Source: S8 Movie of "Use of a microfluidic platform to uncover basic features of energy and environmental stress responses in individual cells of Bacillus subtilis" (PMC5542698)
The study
The authors grow Bacillus subtilis in a microfluidic device under constant medium flow, switch to medium containing a stressor, and follow single-cell lineages to study activity of the general stress sigma factor σB.

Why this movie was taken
It is one of a set in which cells receive different ethanol concentrations as environmental stress; here 2%. The cells are strain MTC1801, called wild-type (all four RsbR proteins present; immotile hag mutation and ytvA deletion in the background). The single grey channel (GFP filter) shows PrsbV-mNeonGreen, a reporter of σB activity. Representative lineages lie in parallel side channels, mother cells toward the bottom, feeding/waste channel toward the top. Images every 10 min at about 37°C, 60X objective; clock in hours:minutes, 00:00 to 25:40. The "+2% ethanol" label appears when ethanol is introduced; it stays in the medium thereafter. No scale bar is given.

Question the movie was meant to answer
Does reporter signal in individual cells change after 2% ethanol is introduced, and if so when, how much, for how long, and how similarly across lineages?

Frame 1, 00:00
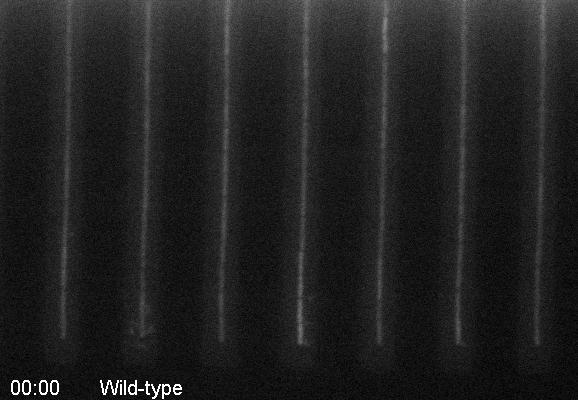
Seven *Bacillus subtilis* lineages grow in single file, each descended from a mother cell held at the closed end of its side channel; growth and division push daughters toward the feeding channel, where flow carries them away. The experiment asks how their general stress switch responds to 2% ethanol. From other work, in unstressed cells the anti-sigma factor RsbW holds σB inactive, while RsbR proteins and RsbS, assembled in stressosomes, sequester RsbT. Environmental stress frees RsbT to activate the phosphatase RsbU; dephosphorylated RsbV then captures RsbW and releases σB. Because σB drives its own operon through the rsbV promoter, PrsbV-mNeonGreen reports its activity, with a delay for protein synthesis and maturation. The reporter is probably stable, so after a pulse it would fade mainly as growth dilutes it.

Ethanol has not arrived, and σB is at or near its basal state: all lineages are uniformly dim, faint enough that cell boundaries cannot be resolved and autofluorescence may contribute. A slightly brighter mother-end stretch in the fourth lineage and a short segment near the open end of the fifth could reflect small spontaneous σB activity, but one frame cannot show this. Faint material beside the second mother cell is probably debris or stray cells.

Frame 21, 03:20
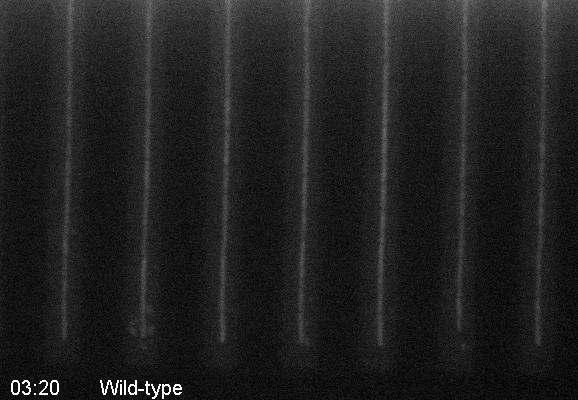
The general stress response stays essentially off before ethanol: no lineage shows sustained PrsbV-mNeonGreen induction over these 200 minutes, and the files remain filled to the open ends, although individual divisions cannot be resolved.

Individual cells nevertheless make small, independent pulses. The brighter mother-end stretch of the fourth lineage moves outward and loses contrast over roughly the first hour. A segment in the first lineage, about 1.5 times its file's level, moves from 01:30 to 02:00 to about 2.4 times its distance from the closed end, and one in the seventh does much the same from 01:50 to 02:30. A signal that travels outward with the cells is carried by them, which uneven focus would not explain, so these are probably chance escapes of σB from RsbW, then diluted and exported. Their movement implies a doubling time of roughly 25 minutes. They are not synchronous, so medium flow alone is not visibly activating the pathway in all cells.

The lowest visible cell of the sixth lineage now ends slightly farther from the closed end, with a faint spot beyond it. This may be a shift within the channel or a dim or damaged cell, but it is not a reporter response.

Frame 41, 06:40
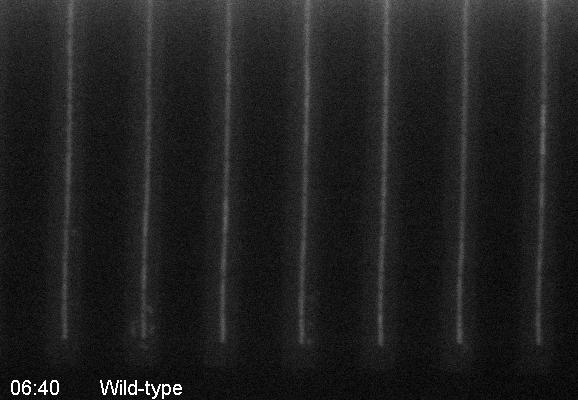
The general stress response remains at baseline: ethanol has still not been introduced, and after 6 h 40 min of steady flow no lineage shows sustained PrsbV-mNeonGreen induction. RsbW is therefore probably still restraining σB in nearly all cells. The reference is only nearly flat, because all files become slightly brighter after about 06:00.

Small departures stay local and unsynchronised, but they behave like real pulses. A segment of the fifth lineage reaches about 1.5 times its file's level at 05:20 to 05:30 and fades as it is carried outward, no longer standing out by 06:10. One in the seventh reaches about 1.7 times its file's level from 06:20 and lies about 1.6-fold farther from the closed end by 06:40, its neighbours still dim. Weak, chance σB activity in single cells, then diluted or pushed out with daughters, fits this well.

The sixth lineage again reaches the closed end by 03:50 and stays there. Its earlier retreat was thus short-lived, favouring a shift or regrowth into the gap over lasting loss of the lineage.

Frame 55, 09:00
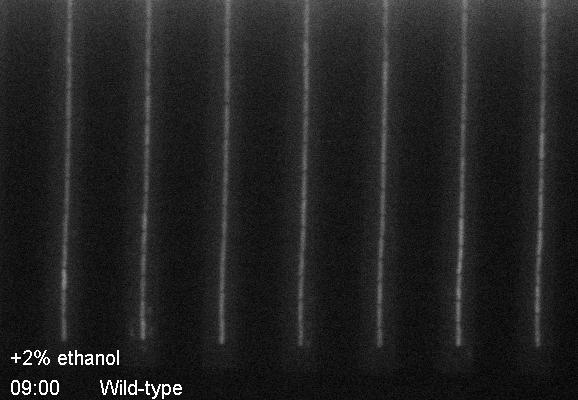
The cells change slowly before any ethanol can act. From 06:40 to 09:00 PrsbV-mNeonGreen signal rises by about a third in all seven lineages, while growth slows from a doubling time near 25 minutes to about 30, the files look slightly thinner, and dark gaps between cells emerge from about 07:50. Slower growth, with less dilution and more completed septa, would produce all of this together, though sharper focus may contribute. The baseline is therefore not flat just before stress.

The 2% ethanol label first appears at 09:00. The cells may not yet be in ethanol: in a later set-up from the same laboratory, switched medium took about 50 minutes to reach them (PMC9765535). The brighter segments near the mother ends of the first, second and sixth lineages are therefore probably spontaneous σB activity; the sixth's was already bright by 08:20.

The innermost cell of the sixth lineage dims at 07:00 and is gone by 07:10, leaving only a faint trace, which fits death or lysis. Its neighbours grow back to the closed end by 08:10, so the lineage continues from a daughter.

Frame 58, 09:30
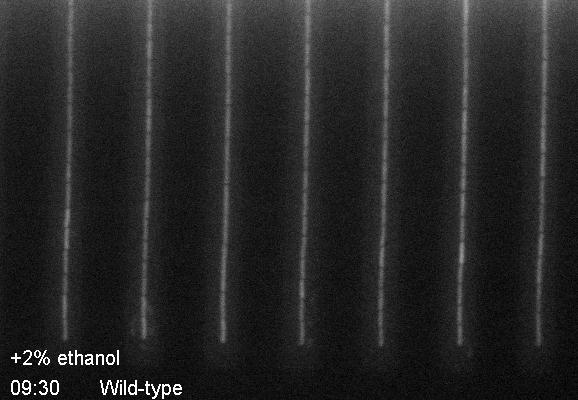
Half an hour after the ethanol label appeared, the cells are still growing fast and show no shared σB induction. Brighter cells serve as tracers. The one near the first mother cell nearly doubles its distance from the closed end, and brighter segments in the second and sixth lineages also move steadily outward. This implies a mass doubling time of roughly 30 minutes, the same as just before the label, so nothing in the cells yet shows that ethanol has reached them.

The tracer cells lose contrast or keep it as they move, and their neighbours do not join them. This fits reporter made before or around the switch, then diluted and exported by growth. Most cells keep a low, similar PrsbV-mNeonGreen signal, with any overall rise too small to separate from rising background near the feeding channel. Either the new medium is still on its way, or σB has been freed so recently that its reporter is not yet mature.

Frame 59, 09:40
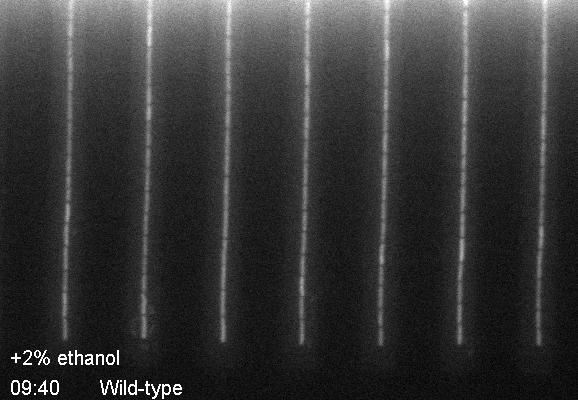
The cells begin a shared σB response, and at the same moment they almost stop growing. PrsbV-mNeonGreen rises by about a fifth in all seven lineages within ten minutes, including the mother-end cells, which lie farthest from the glow at the feeding channel, and many neighbouring cells brighten together. Such synchrony fits a common stress signal, with RsbU activated, RsbV capturing RsbW, and reporter from the freed σB beginning to accumulate.

Cell boundaries that were moving about a quarter farther from the closed end every ten minutes now move only about 4% in every lineage. A sudden check on growth together with reporter induction suggests that ethanol has just reached the cells, some 30 to 40 minutes after the label, although a disturbance of flow at the switch could also check growth.

The glow between the lineages also increases and adds stray light toward the open ends, but the rise remains after that local background is removed. A lasting ethanol gradient along the files is unlikely, because so small a molecule should diffuse along a side channel within seconds.

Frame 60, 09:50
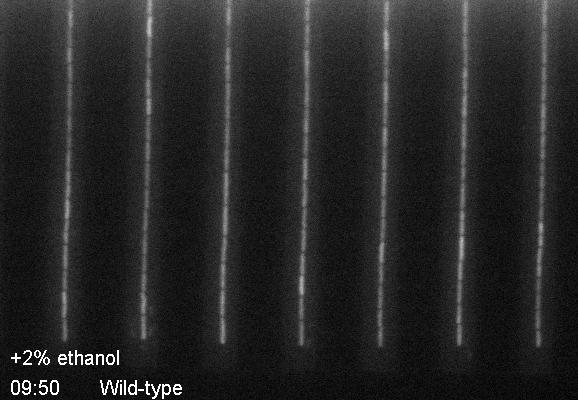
The cells hold the shared rise of 09:40 while growth stays almost arrested. As the glow near the feeding channel falls back, the lineages keep their higher PrsbV-mNeonGreen signal, so that rise was mostly σB output rather than stray light. Cell boundaries in every lineage move only about 3% farther from their closed ends in ten minutes, so the same cells can be recognised in both frames and dilution is nearly absent.

Reporter now differs more clearly from cell to cell. A short segment a little above the fourth mother cell becomes brighter than its neighbours, and segments near the mother end of the first lineage and in the inner halves of the fifth and sixth also stand out. All files are above their level before the rise, but individual cells are probably releasing σB to different extents or at slightly different times, and differences already present before the switch may contribute. No lineage has switched on strongly.

The growth check lasts about twenty minutes so far. Ethanol acting on membranes and enzymes could cause it, as could a brief interruption of flow; the images cannot distinguish these.

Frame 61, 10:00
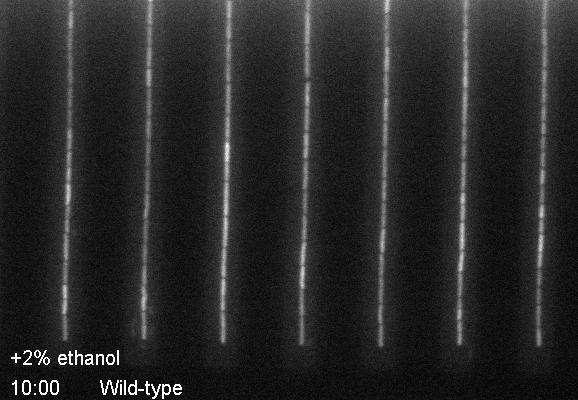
The cells' σB response strengthens in every lineage as growth restarts, about an hour after the ethanol label. Averaged over all files, PrsbV-mNeonGreen rises by almost 30% in ten minutes. The third lineage brightens most, especially one mid-file cell, and several first-lineage cells do too, including the one just above its mother cell. The fifth lineage and the middle of the second rise by about a sixth, so they respond more weakly rather than not at all. The rise lies far from the feeding-channel glow and differs between neighbouring files, so stray light or focus alone is unlikely to explain it. Probably every cell receives the same signal but frees a different amount of σB from RsbW.

Growth is recovering from its near-arrest. Recognisable segments in the first, second and fourth lineages move about 11 to 14% farther from their closed ends in ten minutes, a doubling time near an hour, against about 3% in the interval before. Slow dilution helps reporter accumulate, but the sharp rise in the third lineage still needs new synthesis or maturation.

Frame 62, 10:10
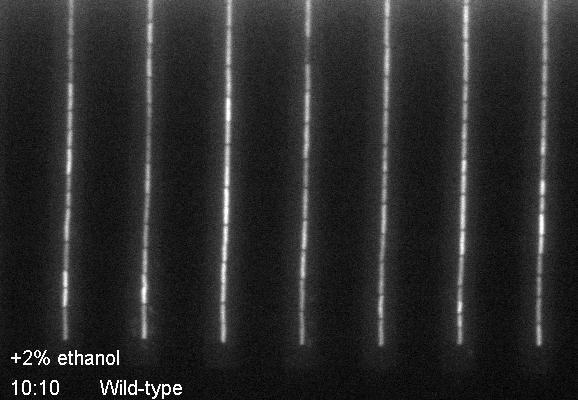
The cells' σB response is now shared by all seven lineages, 70 minutes after the ethanol label and some 30 to 40 minutes after growth first faltered. File-averaged PrsbV-mNeonGreen has roughly doubled from its level at the label, by 1.8- to almost 3-fold in different lineages, and nearly every stretch of every file lies above that level. In the same laboratory, wild-type cells also responded synchronously to 2% ethanol, peaking about 30 minutes after exposure (PMC9765535). In the companion movie, cells lacking RsbU show almost no rise at this time, so the response needs the RsbU branch.

Within this common response strength varies. The third lineage, the pairs of cells just above the first and second mother cells, and inner-half segments of the sixth and seventh are brightest. The fifth lineage, the middle of the second and the first mother cell are dimmer, though they too have risen by at least half. Close relatives thus differ, probably in how much σB escapes RsbW.

Growth is back near full pace: tracer cells move about 21 to 23% farther from their closed ends, a doubling time near 35 minutes. Dilution at that rate would remove almost a fifth of the reporter, so cells must be making or maturing it faster.

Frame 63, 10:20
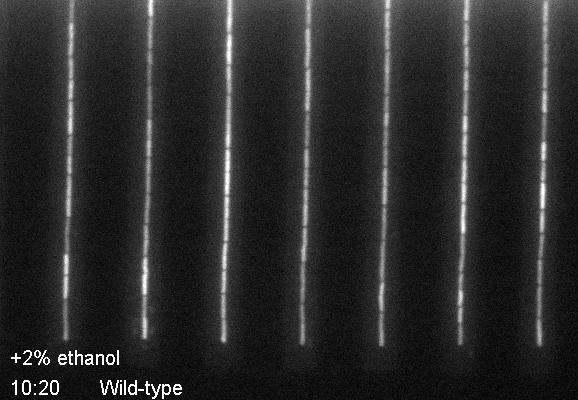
The cells' σB response is at its plateau, 80 minutes after the ethanol label, while they grow at full pace. File-averaged PrsbV-mNeonGreen is unchanged over ten minutes at about 2.2 times its level at the label. Recognisable segments in the first, third, fourth and seventh lineages move roughly 22 to 27% farther from their closed ends, a doubling time near 30 minutes, so growth has recovered completely from its check at 09:30 to 09:50. At this rate new or maturing reporter must be offsetting the loss of about a fifth by dilution.

The pairs above the first and second mother cells and the inner-half segments of the third and seventh lineages stay bright as they lengthen. The bright mid-file cell of the third lineage dims a little as it grows outward, which would fit σB being recaptured by RsbW there.

Close relatives still differ. At the closed end of the second lineage a short cell now stands out from the dimmer one above it, whereas the first mother cell lengthens and stays dimmer than its neighbours. The fifth lineage remains the weakest yet is almost twice its earlier level, so the response is general but graded.

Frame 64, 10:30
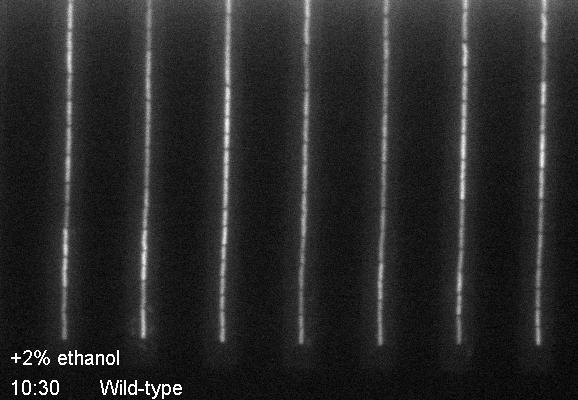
The σB response now seems to be easing, about 90 minutes after the ethanol label, because growth is diluting PrsbV-mNeonGreen faster than the cells replace it. The bright pairs above the first and second mother cells, the short cell at the closed end of the second lineage and the bright stretch of the third all dim as they lengthen, and the files on average lose about an eighth of their signal. Growth at this rate would by itself remove almost a quarter, so cells must still be making some reporter, but less than before, as expected if RsbW is recapturing σB. A slight focus change could contribute, and one interval cannot show that the pulse is over.

Growth remains vigorous: recognisable segments in the first, second, third, sixth and seventh lineages move about 28 to 33% farther from their closed ends, a doubling time near 25 to 28 minutes.

Sister stretches keep their ranking: the first mother cell's dim stretch lengthens, and a faint gap suggests it has divided, yet it stays dim below its brighter neighbours. This favours a lasting difference in σB output over a mere delay.

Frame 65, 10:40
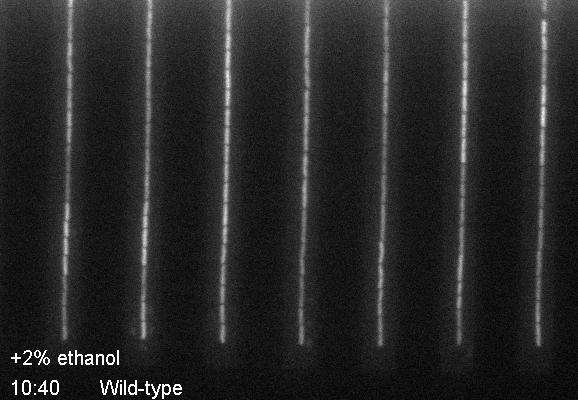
The cells' σB response keeps declining, 100 minutes after the ethanol label, with growth diluting and exporting the PrsbV-mNeonGreen made earlier. The bright stretches above the first and second mother cells dim as they lengthen, as does the bright block of the sixth lineage, and no new cell switches on to replace them. All seven lineages dim together, which supports RsbW regaining control of σB, although some synthesis may continue: the brightest cells of the seventh lineage lose little contrast.

The bright blocks in the sixth and seventh keep sharp inner edges as they move outward, and the cells behind them stay dimmer. Reporter level therefore follows descent: related cells inherit similar amounts, while those nearer the mother do not catch up.

Those edges, with ones in the first, second and fifth lineages, move about 23 to 27% farther from the closed ends, a doubling time of 29 to 34 minutes. After the short check at 09:30 to 09:50, the cells are thus growing as fast as just before it, although ethanol remains.

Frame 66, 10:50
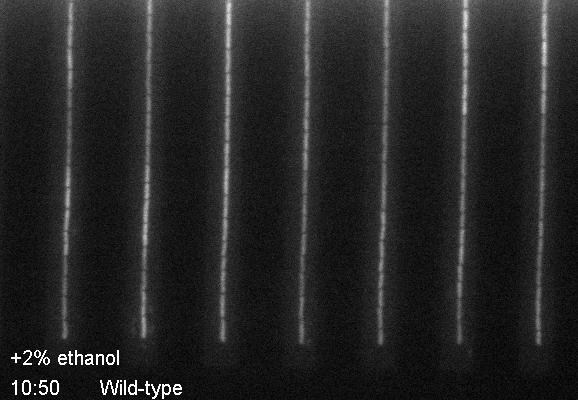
The σB response keeps receding, 110 minutes after the ethanol label, as the cells go on growing at full pace and dilute reporter made earlier. Edges of the bright stretches in the first, second, sixth and seventh lineages move about 26 to 28% farther from their closed ends, giving a doubling time near 28 to 30 minutes.

The stretches in the first and second lineages dim as they lengthen, and the third becomes more even. Since 10:20 the signal above its level at the label has fallen about as fast as growth alone would dilute it, so little extra PrsbV-mNeonGreen seems to be made; RsbW has probably recaptured most σB although ethanol remains.

The mother-end cells of the second lineage are an exception: they lengthen yet still stand out from the dimmer cells just above. The first mother cell may also be slightly brighter at its tip, but only marginally. Some σB output may therefore persist in individual cells, without a new shared pulse.

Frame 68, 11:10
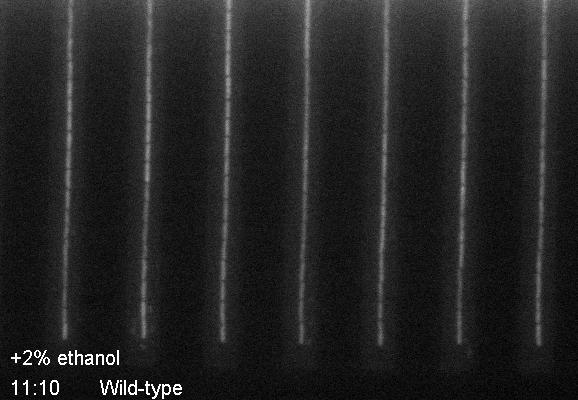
The cells' σB response has largely subsided, about two hours after the ethanol label, as rapid growth dilutes and carries away the earlier PrsbV-mNeonGreen. File-averaged signal is within about a sixth of its level at the label. The bright outer blocks of the sixth and seventh lineages reach the feeding channel and are exported, while the stretches in the first to third dim as they lengthen; their successors remain dimmer. RsbW probably again holds most σB, despite continued ethanol.

The second lineage's bright block keeps a sharp inner edge while its distance from the closed end increases by about 70% over twenty minutes. An inner edge in the sixth moves out by a similar proportion, and the exported blocks moved 25 to 27% in ten minutes. Doubling therefore takes roughly 25 to 31 minutes, long enough to leave about 60% of stable reporter after twenty minutes without new synthesis.

The second lineage's mother-end cells remain brighter than those just above as they lengthen, so low σB output may persist there, although nearby stray material adds some light.

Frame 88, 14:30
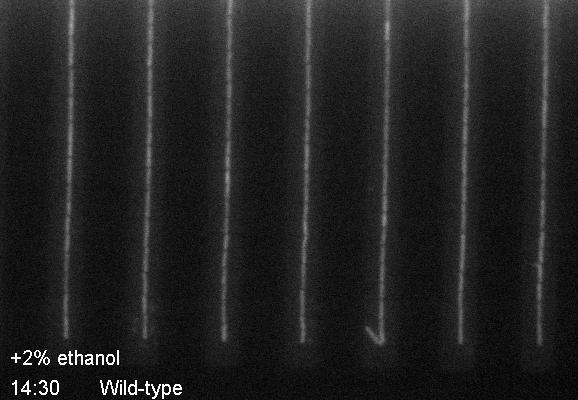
The σB response stays low through almost six hours of continuous ethanol, with no second shared pulse. By 11:40 most of the brighter stretches have faded or left, and the lineages remain dim to about 12:50. Softer cell boundaries then suggest that focus also lowers the signal.

From 13:20 modestly brighter PrsbV-mNeonGreen blocks reappear at different times and places: in the first, fifth and seventh lineages, then the fourth and sixth by 14:00, with one mid-file in the third at 14:30. These are probably local, weak escapes of σB from RsbW, resembling the fluctuations before ethanol. If the first lineage's block at 13:20 is the one near its open end at 14:00, it moved about 2.5-fold farther from the closed end, a doubling time near 30 minutes, so growth remains fast.

At the closed end of the fifth lineage, a cell projects sideways by 14:00 and lies obliquely beside the file at 14:30. Growth has probably pushed it out of line, rather than stress.

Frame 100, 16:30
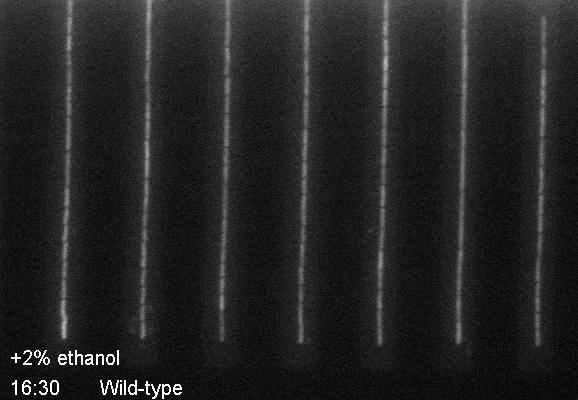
The cells keep σB low on average, about 5.5 to 7.5 hours into ethanol, but individual cells now release it in brief, independent pulses. A third-lineage segment brightens sharply at 15:30 and moves about 1.5-fold farther from the closed end by 15:50; the second and fifth lineages show bright segments by 16:10, and the cells at the first lineage's closed end brighten between 15:50 and 16:30. Neighbours stay dim, so σB probably escapes RsbW cell by cell, with threshold noise under a weak, lasting stress signal. Such segments are now commoner than before ethanol: a stretch at least 1.5 times its file's level appears in about a fifth of observations, against 4% earlier. In the companion movie, cells without RsbU show none in this period, which points to the ethanol pathway.

The third-lineage segment's movement implies a doubling time near 34 minutes, so growth still dilutes and exports each pulse.

From about 15:00 the sixth file loses most of its visible cell boundaries while growing normally; its cells have probably become longer or stay joined as chains, a known B. subtilis state (PMC13277317). The fifth lineage's displaced cell grows into a folded cluster, which clears between 16:20 and 16:30, supporting crowding rather than stress. The seventh file has just lost its outermost cells, probably to flow.

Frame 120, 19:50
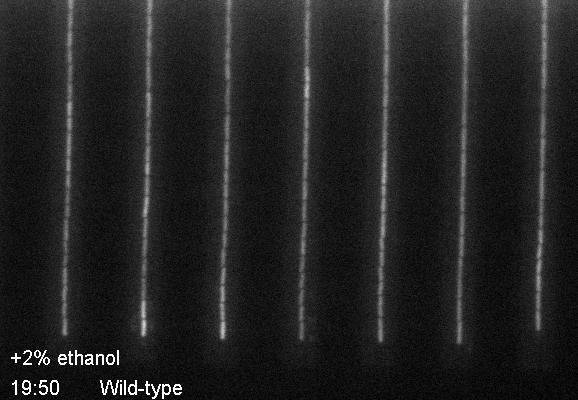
The cells keep firing σB one by one, about 7.5 to 11 hours into continuous ethanol, and no pulse spreads across all lineages. At 17:00 a third-lineage segment is sharply brighter than the dim cells nearer its mother. By 17:40 a longer, fainter block, probably its descendants, lies about 2.6-fold farther from the closed end, implying a doubling time near 29 minutes. Growth thus erases that pulse once RsbW recaptures σB.

Mother-end cells switch on too. The closed ends of the second and third lineages both brighten from about 18:50. The second's peaks near 19:10 and is still almost as bright at 19:50 although the stretch is longer; dilution alone would have removed much of the excess, so σB output continues there. The third's goes on rising. Their coincidence may be chance, since the other files do not join. A general level about a third above that at the ethanol label also builds up, perhaps partly through slower growth.

The sixth file still lacks clear cell boundaries until about 19:20, then regains them. The innermost cell of the seventh fades in place between 19:00 and 19:20 and disappears, leaving a gap; a dying or lysing mother cell fits this better than a shift of the file.

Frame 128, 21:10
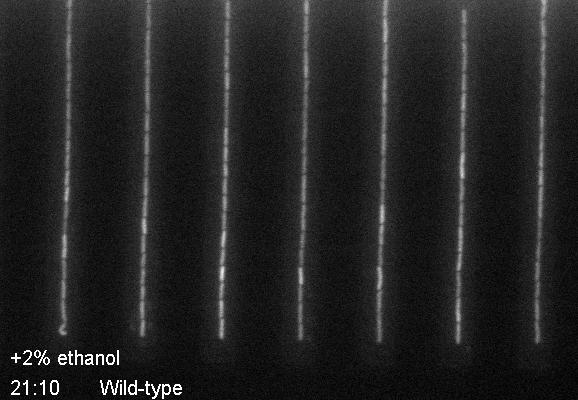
The cells keep releasing σB independently, 11 to 12.5 hours into continuous ethanol, and some episodes are long. The third lineage's mother-end stretch, bright since about 18:50, peaks near 20:20 in PrsbV-mNeonGreen and stays above its file until about 21:00 while it lengthens, so σB output there must have outpaced or balanced dilution for over an hour; by 21:10 its brightest cell lies farther out and the mother end is dimmer. The second lineage's episode holds until about 20:10, then fades as it moves outward. New bright segments mark the fourth, fifth and sixth lineages beside dim neighbours, favouring cell-by-cell escape from RsbW over a shared signal.

Bright edges in the fourth to sixth lineages imply doubling in roughly 35 to 37 minutes; the second's takes longer, perhaps 45. Growth is slower than early in ethanol, but continues. Files are on average about 1.5 times as bright as at the ethanol label; slower dilution may account for part of this.

The seventh file again reaches its closed end by 20:00, so its daughters have grown into the space left by the lost mother cell. The first file's innermost cell curls into a hook by 21:10, probably from crowding, and the sixth loses its outermost cells.

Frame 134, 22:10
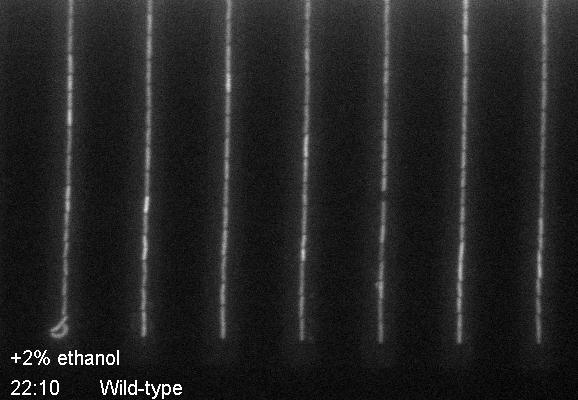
The cells still release σB one at a time, about 12.5 to 13.5 hours into ethanol. The sixth lineage's innermost cells brighten in PrsbV-mNeonGreen abruptly by 21:20, are brightest then, and form a longer, dimmer block displaced from the mother end, as a short burst diluted by growth predicts. In the seventh, cells just above a dim mother cell brighten from about 21:20 and their block also moves outward, while a mid-file second-lineage cell becomes the brightest by 22:10 beside dim neighbours. The fourth lineage starts a new episode behind an older block, so a lineage can fire repeatedly, probably because RsbW keeps recapturing σB under weak, persistent stress signalling. Bright segments are at their most frequent here, standing out in about half of all observations.

That older block moves about threefold farther from the closed end in an hour, a doubling time near 37 minutes, supporting slower growth than early in the ethanol exposure.

The first file's hook grows into a loop, consistent with crowding. A gap opens mid-file in the fifth by 22:00 and moves outward; a cell may have lysed or become too dim to see, or neighbours may simply have separated.

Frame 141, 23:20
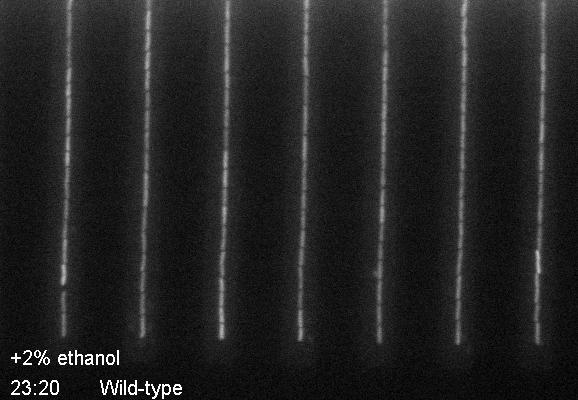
The cells go on releasing σB independently, about 13.5 to 14.5 hours into ethanol. The third lineage's mother-end cells brighten in PrsbV-mNeonGreen from about 22:30, and the innermost stay bright to 23:20 while their block lengthens about 2.5-fold, so synthesis there must have opposed dilution for most of an hour. A cell in the inner part of the seventh brightens sharply by 23:10 beside dimmer mother-end cells. Meanwhile the second lineage's burst is exported and its successors remain dim, as expected if RsbW recaptures σB there.

That burst's brightest cell and the third lineage's block edge both imply a doubling time near 38 minutes, supporting slower but steady growth.

The first file's loop clears between 22:20 and 22:30, leaving a gap above its innermost cells. These lengthen into it while the cell beyond, which brightens, hardly moves after 23:00; empty space being filled fits better than an unseen dim cell. Whether the gap influences that cell's σB is unknown. The fifth's gap moves outward and is lost from view.

